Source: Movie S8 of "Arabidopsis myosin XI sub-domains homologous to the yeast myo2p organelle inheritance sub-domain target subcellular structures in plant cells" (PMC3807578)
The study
The authors fuse YFP to a 42-amino-acid piece (the PAL sub-domain) of the tail of Arabidopsis myosin XI motor proteins, express the fusions transiently in Nicotiana benthamiana leaves, and examine where they go and how labelled structures behave. The fusions lack the motor domain.

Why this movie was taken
To test expression of several fragments together. Leaf epidermal cells were infiltrated simultaneously with three Agrobacterium strains carrying YFP fusions of the XI-H, XI-I and XI-K PAL sub-domains, with no organelle marker. Yellow is YFP from any of the three; not every cell necessarily expresses all of them. Single panel, spinning disc confocal, 60X objective; caption gives 25 frames at 0.2 s intervals (about 5 s). The file repeats frames. No scale bar or clock is visible in the frames seen.

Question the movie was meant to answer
How do YFP-labelled vesicles behave over time in cells infiltrated with all three fusions?

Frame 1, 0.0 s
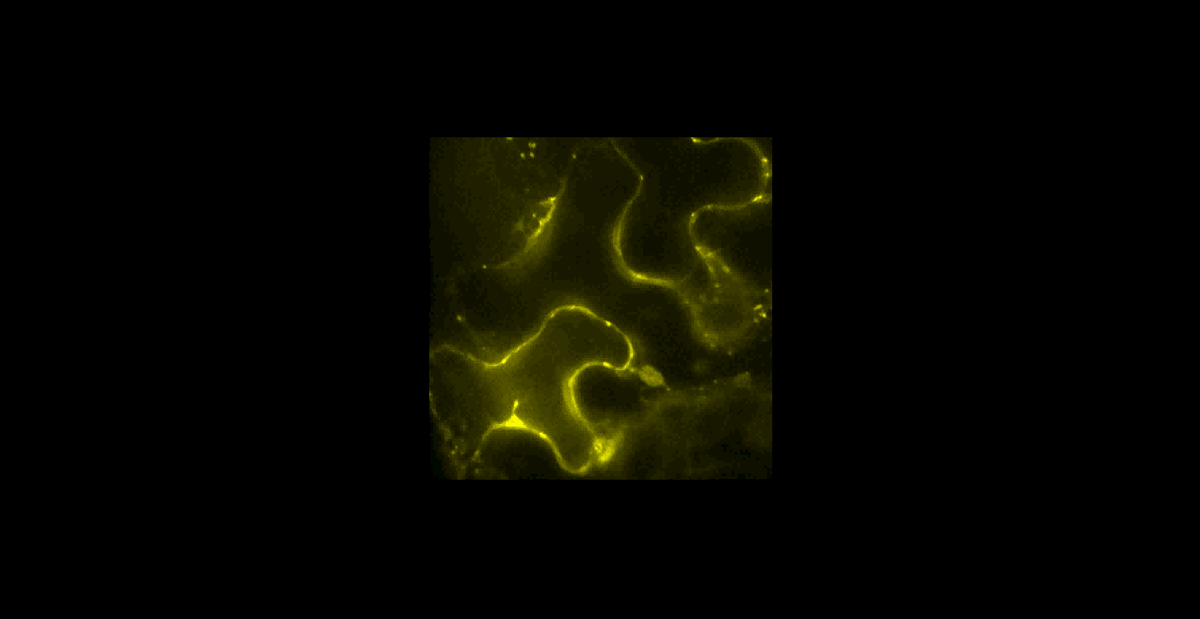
These are leaf epidermal pavement cells of *Nicotiana benthamiana*, whose large vacuoles press the cytoplasm into a thin layer against lobed, interlocking walls. In such cells, myosin XI motors walk along actin filaments, hauling vesicles and organelles and driving cytoplasmic streaming; the tail helps select cargo. The YFP fusions carry only the PAL piece of the XI-H, XI-I and XI-K tails, so they cannot walk themselves. Any labelled body that travels must be pulled by the cell's own motors, carried by streaming, or diffusing. Tail fragments can also compete with native myosins for cargo, so movement will show whether transport persists with these fragments present, though one YFP colour cannot tell them apart.

At the start, the fusions occupy both a diffuse pool and discrete structures. YFP follows the sinuous cortical cytoplasm, while the vacuole-filled interiors stay dim. Bright puncta, probably vesicles or small organelles, sit along this layer and in small clusters elsewhere. In one cell, cytoplasm pools in a wedge on the cortex and extends a short strand inward, ending in a bright body, a possible transport route. A diffusely labelled oval body beside a neighbouring lobe could be a nucleus or a cytoplasmic pocket. Whether any of these move, one frame cannot say.

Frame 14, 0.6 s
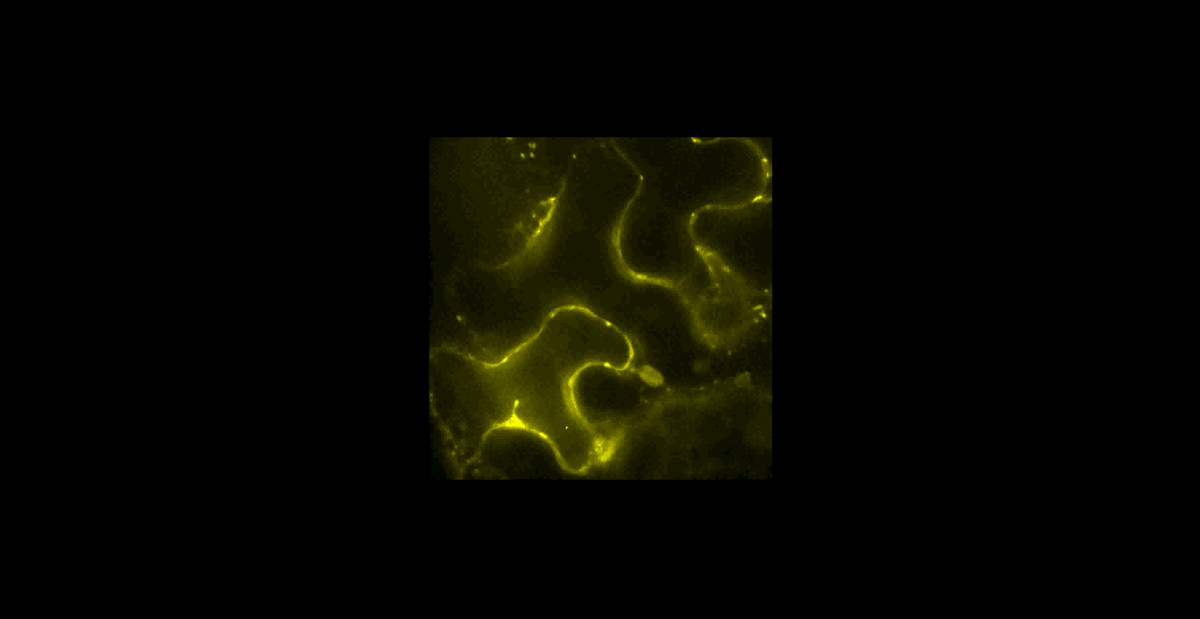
One labelled body travels along the lobed cell's cortex while most others hold position. Where the cortical layer runs down from the wedge toward a neighbouring cell, a bright, elongated punctum slides along that layer in nearly equal steps at 0.2, 0.5 and 0.6 s, covering between three and four of its own widths. Equal steps in one direction do not look like diffusion. The fusion has no motor domain, so a native myosin on an actin track, or streaming, probably carries the body. It dims by the last step, perhaps leaving the thin optical section. A bright punctum close by barely moves, so the leaf itself did not shift.

The large cortical puncta, the small clusters, the wedge and the bead on its strand stay put. Stillness need not be abnormal: in other *N. benthamiana* leaf cells, Golgi and mitochondria average about 1 micrometre per second, yet many are nearly immotile (PMC4591342). The punctum at the thin end of the crescent fades stepwise and is lost by 0.6 s with only a slight shift, so it probably left the section. The pixel-sharp speck inside the lobed cell, seen only now, is probably detector noise.

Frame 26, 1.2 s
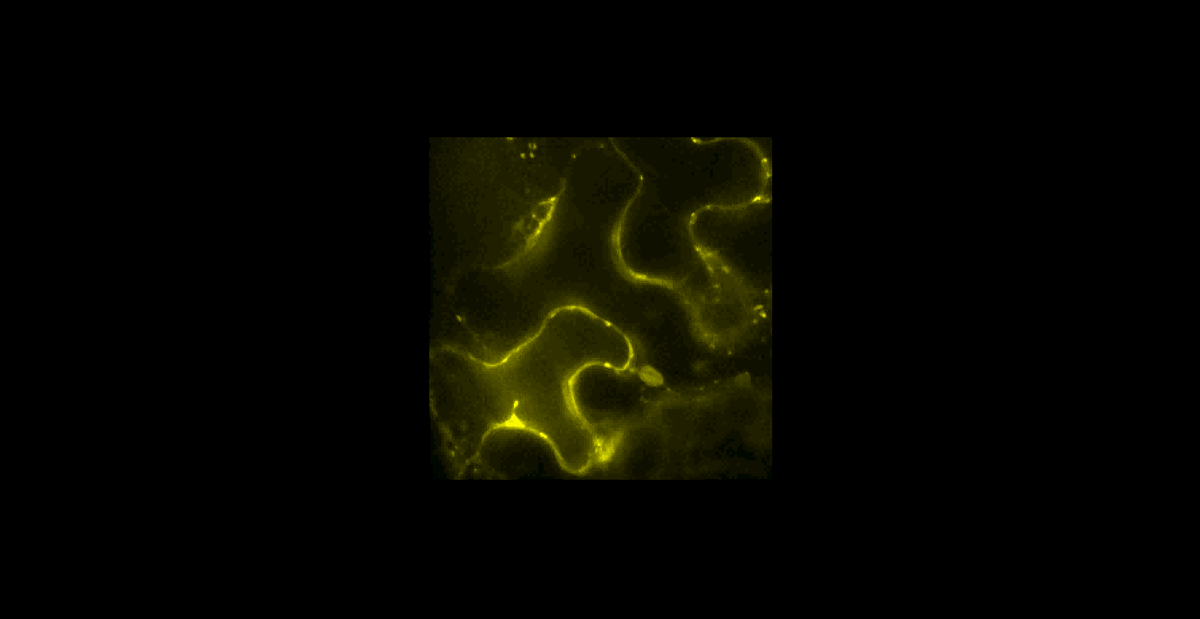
The cells return to slow, local change, and the body that ran along the lobed cell's cortex has stopped. It stays dim at the end of its path from 0.6 s to 1.2 s, as cargo would on pausing, although partial loss from the optical section would also dim it. At the lobed cell's lower corner, a small ring of bright spots in the cytoplasmic patch resolves into an upper spot and a fainter lower one by 1.1 s, so cytoplasm there is probably being rearranged.

In the upper cell, the crescent keeps its layout: the bright band, the short arm at its upper end and the single punctum beside it hold position. By 1.2 s a fine bridge joins that punctum to the band, perhaps a thin cytoplasmic strand between vacuole lobes or unlabelled organelles.

On the curved cortex of the cell with the broad cytoplasmic pocket, one punctum begins to dim in place while another, beside the brightest body, becomes clearer. The lobed cell's bead and large cortical puncta do not move. The speck inside the lobed cell is gone by 0.9 s, which supports detector noise.

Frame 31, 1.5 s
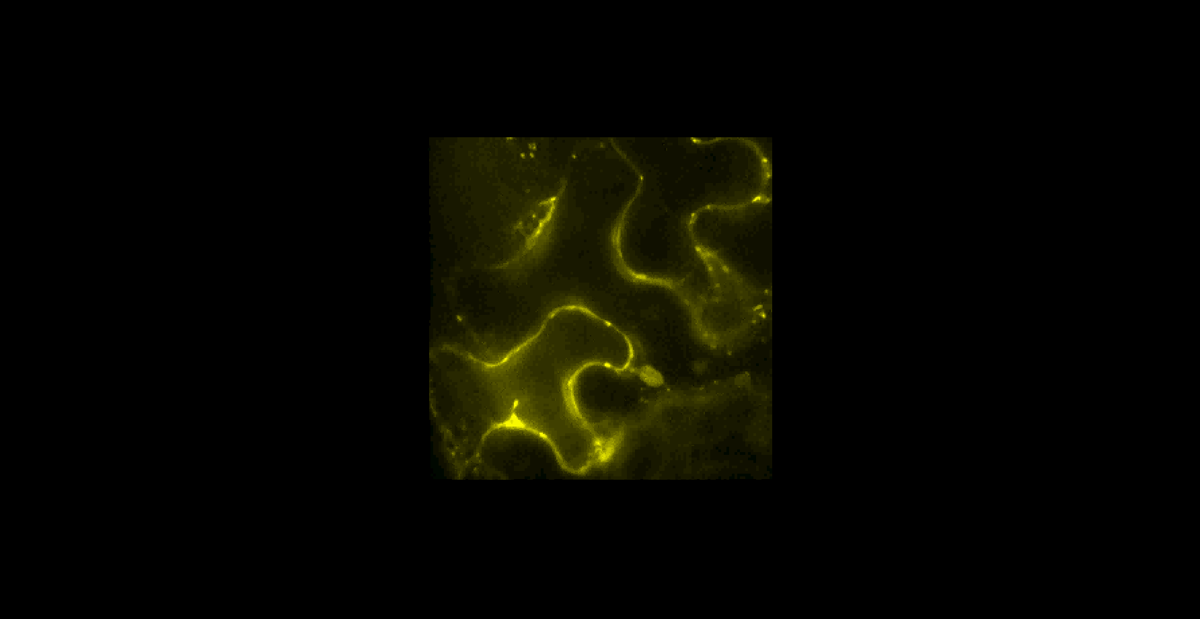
The cells show little transport in this quarter second, and the brightest labelled bodies stay put. In the upper cell, the fine bridge between the crescent's punctum and its band weakens, while the punctum, the band and the short upper arm remain. A thin strand that fades within about 0.2 s could be moving cytoplasm, but so weak a signal could also change with slight focus shifts.

In the cell with the broad pocket, the faintest member of the small cluster has started to shift away from its brighter neighbours, by roughly half its own width since 1.1 s, and those neighbours keep their places. A spot also brightens on the cortical layer where the earlier body began its run, perhaps another labelled body entering the section.

The lobed cell's cortical puncta, wedge and bead are unchanged; the bead's brightness varies no more than that of stationary puncta. It therefore behaves more like a tethered body or a local swelling of cytoplasm than cargo in transit. Stillness beside moving bodies shows that the cells are not globally immobile, but does not show that the tail fragments cause the difference.

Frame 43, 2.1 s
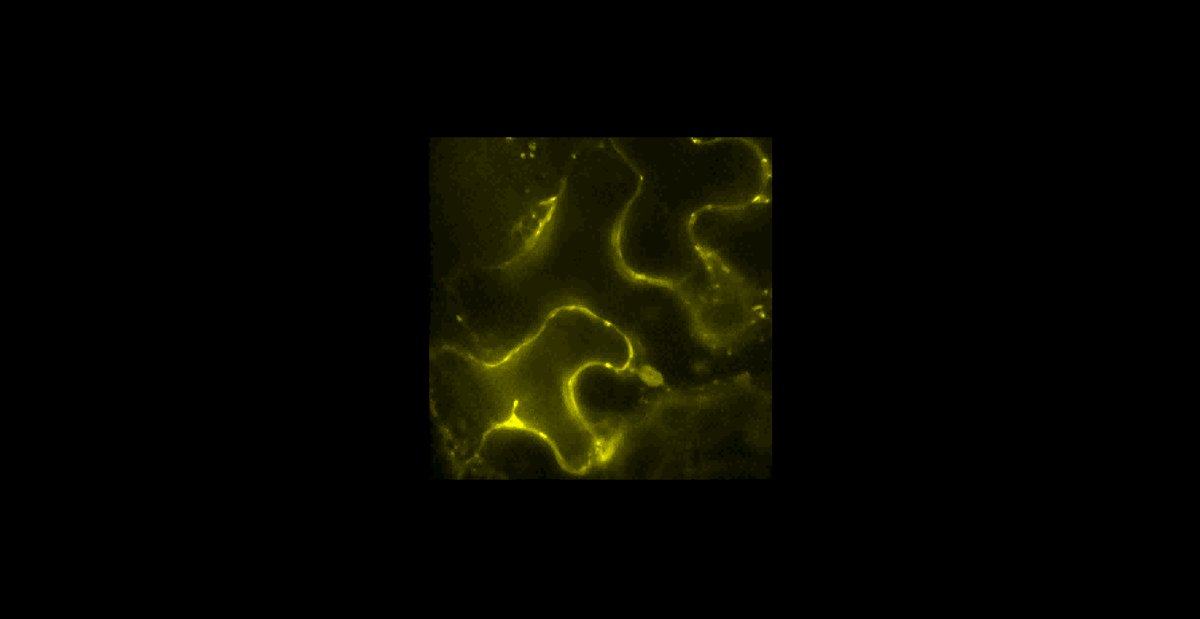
The cells move a few labelled bodies by small amounts while the largest stay anchored. In the cell with the broad pocket, the faint member of the small cluster slides until about 1.7 to 1.9 s and then holds, having moved about one of its own widths since 1.1 s. In the same cell, the elongated punctum on one arm of the forked cytoplasm has become rounder and has slid a little along the arm toward the cortex. Both movements are slow. They could be weak motor drive, drift of the surrounding cytoplasm or a loosening tether.

On that cell's curved cortex, the punctum beside the brightest body brightens strongly by 1.9 s with no visible path along the wall, so it probably entered the thin optical section from above or below.

In the upper cell, the fine bridge beside the crescent returns at 1.7 s and is gone by 1.9 s, while the punctum and main band persist. The lobed cell's bead keeps its place, and its size and brightness change no more than those of stationary puncta. The strand below it looks slightly brighter at 2.1 s, too small a change to show cytoplasm draining from the bead.

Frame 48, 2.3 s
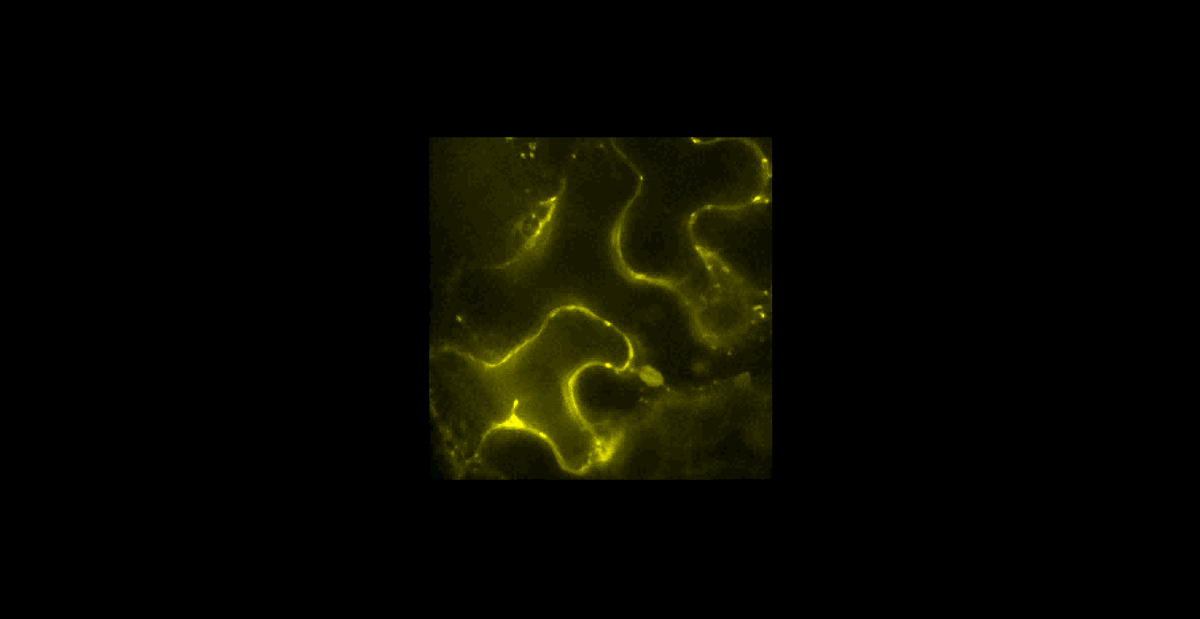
The cells show only slight transport over this fifth of a second. The small isolated punctum beside the bright cluster, in the cell with the broad pocket, has begun to edge toward the cluster, though by less than its own width so far. On the same cell's curved cortex, the punctum that began to dim at about 1.2 s fades further, while its neighbours stay bright. A general focus change is therefore unlikely, and it has probably left the thin section or lost its label.

In the upper cell, faint label beside the crescent gathers into a clearer, rounded outline around a dark gap, while the main band keeps its course. Labelled cytoplasm is probably wrapping a small lobe of vacuole or an unlabelled organelle. A plastid would be one candidate, but without an organelle marker this is a guess, and a small focus shift could also sharpen the outline.

In the lobed cell, the wedge, the bead and the large cortical puncta hold their places. The bead shows no change beyond noise, so whether it is a swelling or a tethered body remains open.

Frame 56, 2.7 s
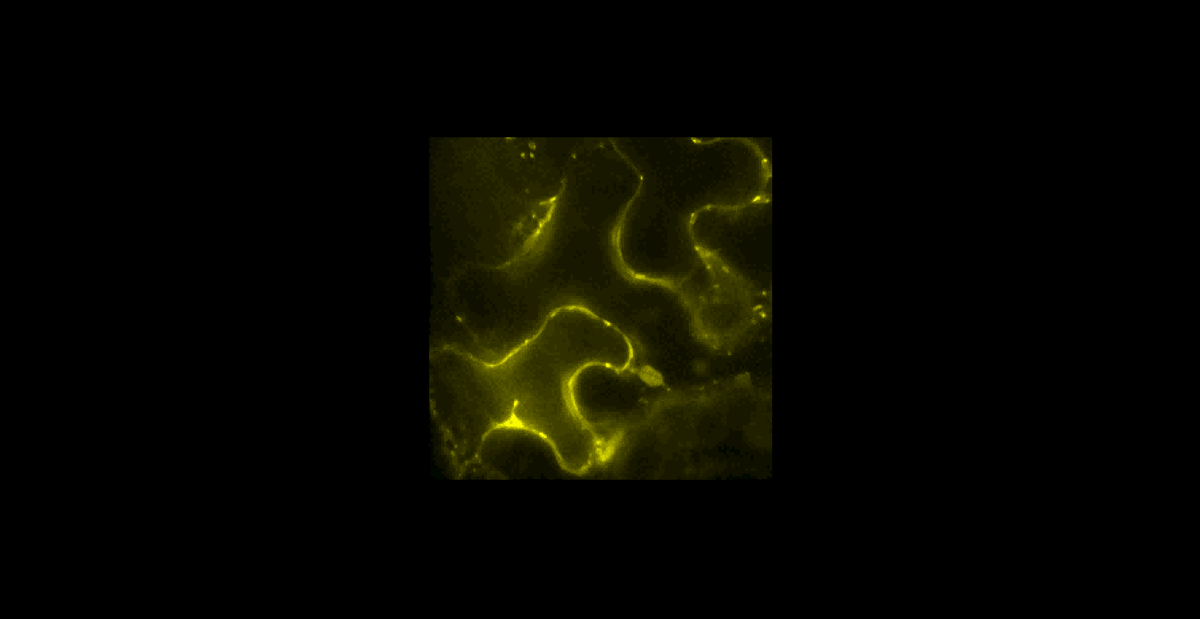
A small labelled body now appears in the lobed cell's cortical cytoplasm, while the large puncta elsewhere along that layer stay put. On the straight stretch of the upper wall, where the layer was smooth at 2.3 s, a faint thickening shows at 2.6 s and a distinct punctum by 2.7 s. No approach along the wall is visible, so it probably rose into the thin optical section from cytoplasm above or below, carried by flow, a motor or diffusion. Local gathering of the fusions, or a slight focus change, could look the same.

A second body is moving in the cell with the broad pocket. The isolated punctum beside the bright cluster slides by about half its own width in this interval, toward and past the cluster's upper member, while the two bright cluster bodies stay still. Movement of one body beside fixed ones cannot be stage drift, so local transport is likely, by a native motor or by flow.

In the upper cell, the rounded outline beside the crescent is fainter, though a dark gap with a faint rim remains; this change is close to noise. The bead stays at its strand's tip.

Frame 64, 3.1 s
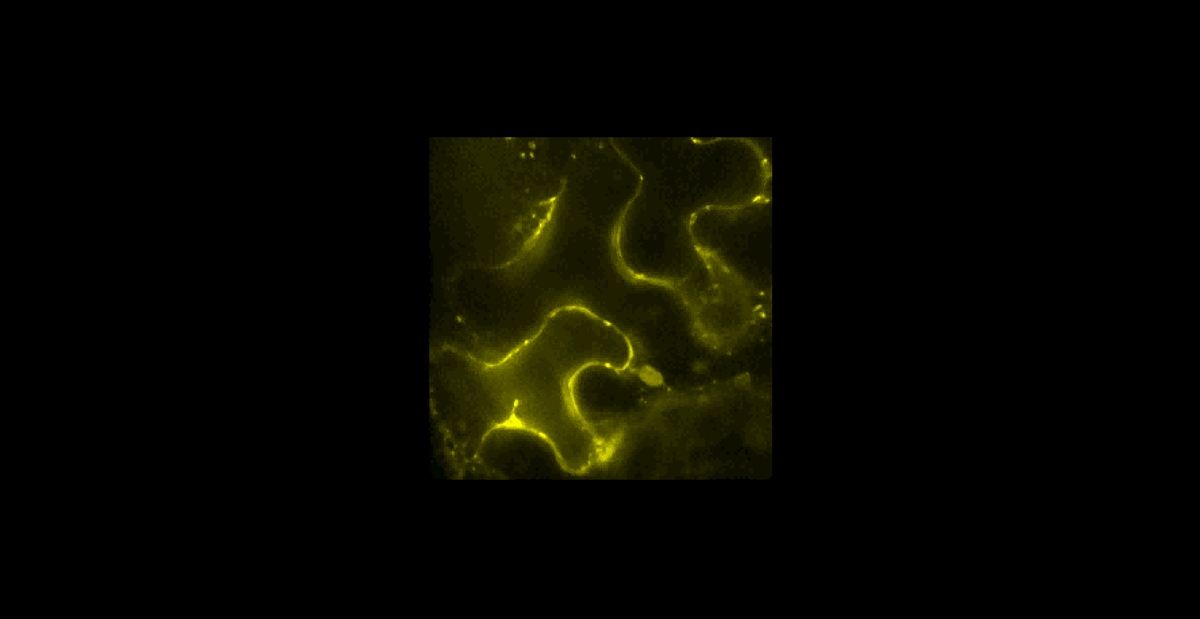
The isolated punctum in the cell with the broad pocket is now moving at its fastest, while the two bright bodies of the cluster beside it stay fixed. It slides by more than half its own width between 2.7 and 3.1 s, continuing the direction it took before, and it also brightens, so it may be rising into better focus. A smooth course beside stationary neighbours is hard to explain by drift of the leaf or by random jitter. A native motor on an actin track is the likely driver, with local streaming as an alternative; the tail fusion itself has no motor.

The lobed cell keeps its newly visible cortical body in place on the straight stretch of the upper wall, with no progress along the cortex. It may be tethered, paused, or a local concentration of the fusions in the section; 0.4 s is too short to decide.

The crescent, the wedge, its strand and the bead show no change beyond noise. Moving and stationary labelled bodies therefore coexist within one cell, so the fragments have not stopped all transport, although the movie has no control to show whether they slowed it.

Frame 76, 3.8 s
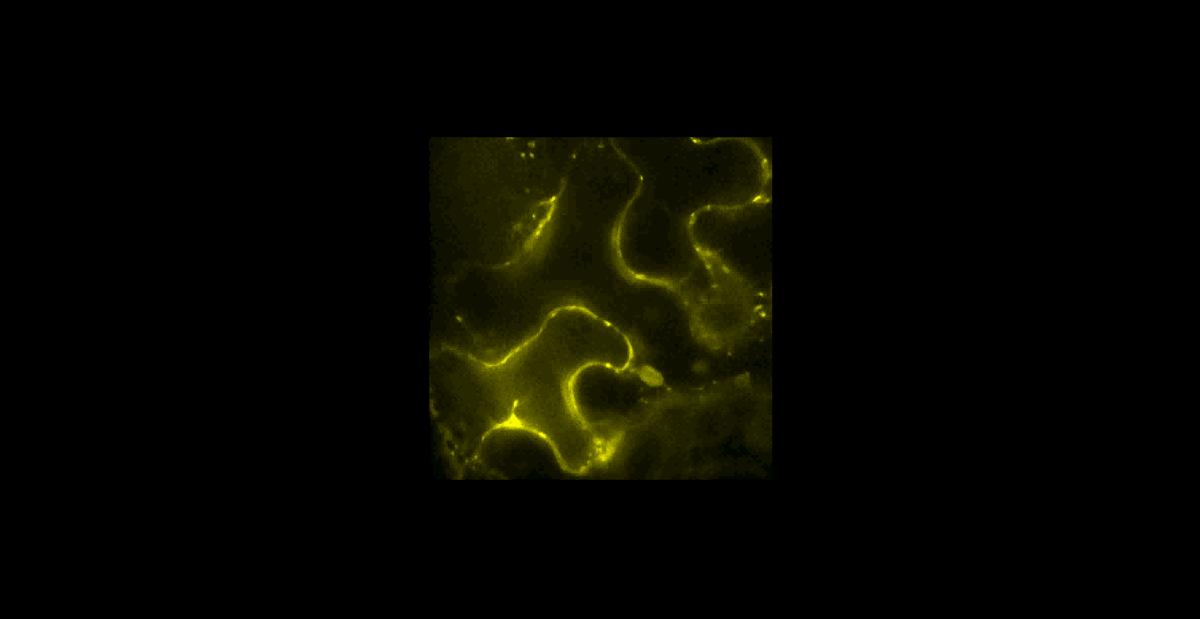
The cells bring one movement to an end and lose a small cortical body. In the cell with the broad pocket, the isolated punctum slides slightly further until about 3.4 s, then holds its new place, about two of its own widths from where it began. A move followed by a stop resembles the stop-and-go transport known for plant organelles, although a single step cannot identify the motor.

In the lobed cell, the punctum on the straight stretch of the upper wall dims from 3.4 s and has merged into a smooth cortical layer by 3.8 s, with at most a slight shift along the wall as it fades. Stable tethering in the section is therefore unlikely for this body. It probably passed through the thin optical section, carried by flow, a motor or diffusion, or was a brief local gathering of the fusions that dispersed. The large puncta farther along the same cortex stay bright, which argues against a general focus shift, though not a local one.

The upper cell's crescent keeps its band, upper arm and punctum, and the bead stays at its strand's tip, so the stable and moving populations remain side by side.

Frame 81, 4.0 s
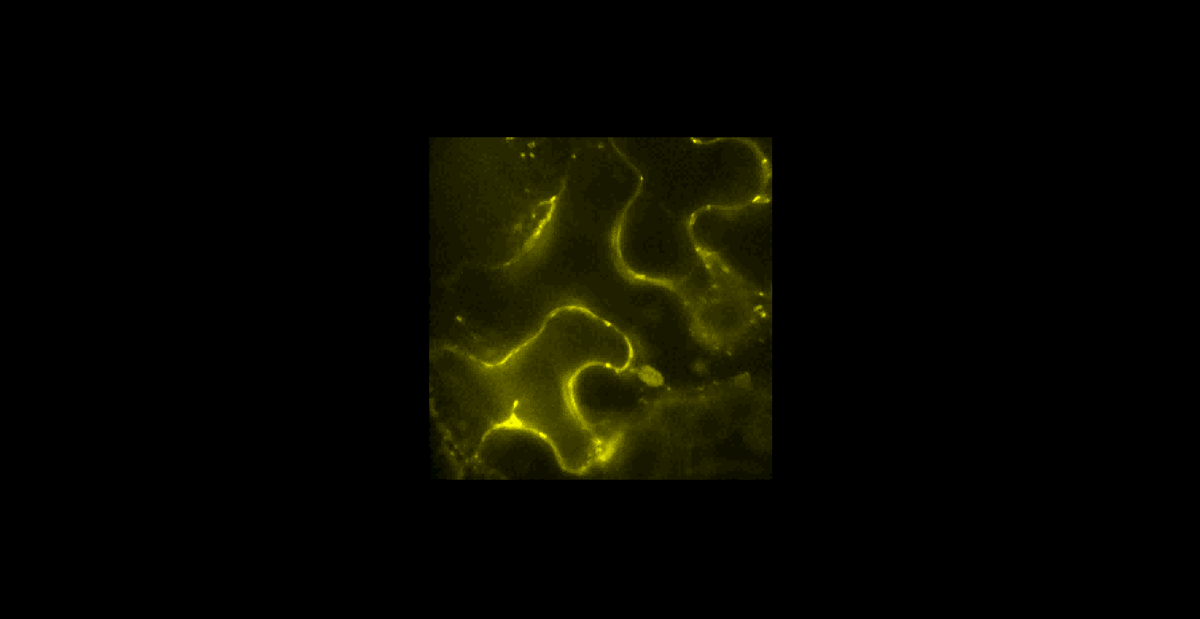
The cells show no directed transport over this fifth of a second, and their labelled bodies stay where they were. The isolated punctum that slid toward the cluster in the cell with the broad pocket keeps its new place, so its move was a short step rather than the start of a long run. The large cortical puncta and the clusters in neighbouring cells have not moved either. Tethering, a pause or weak motor drive would each look like this.

In the upper cell, the punctum beside the crescent dims but remains visible in the same place, and the band and upper arm are unchanged. The whole field is brighter in this image, so such a small dimming is not good evidence that the body left the section. In the lobed cell, the bead holds its position at the strand's tip without gaining size, and whether it is a swelling or a tethered body remains open.

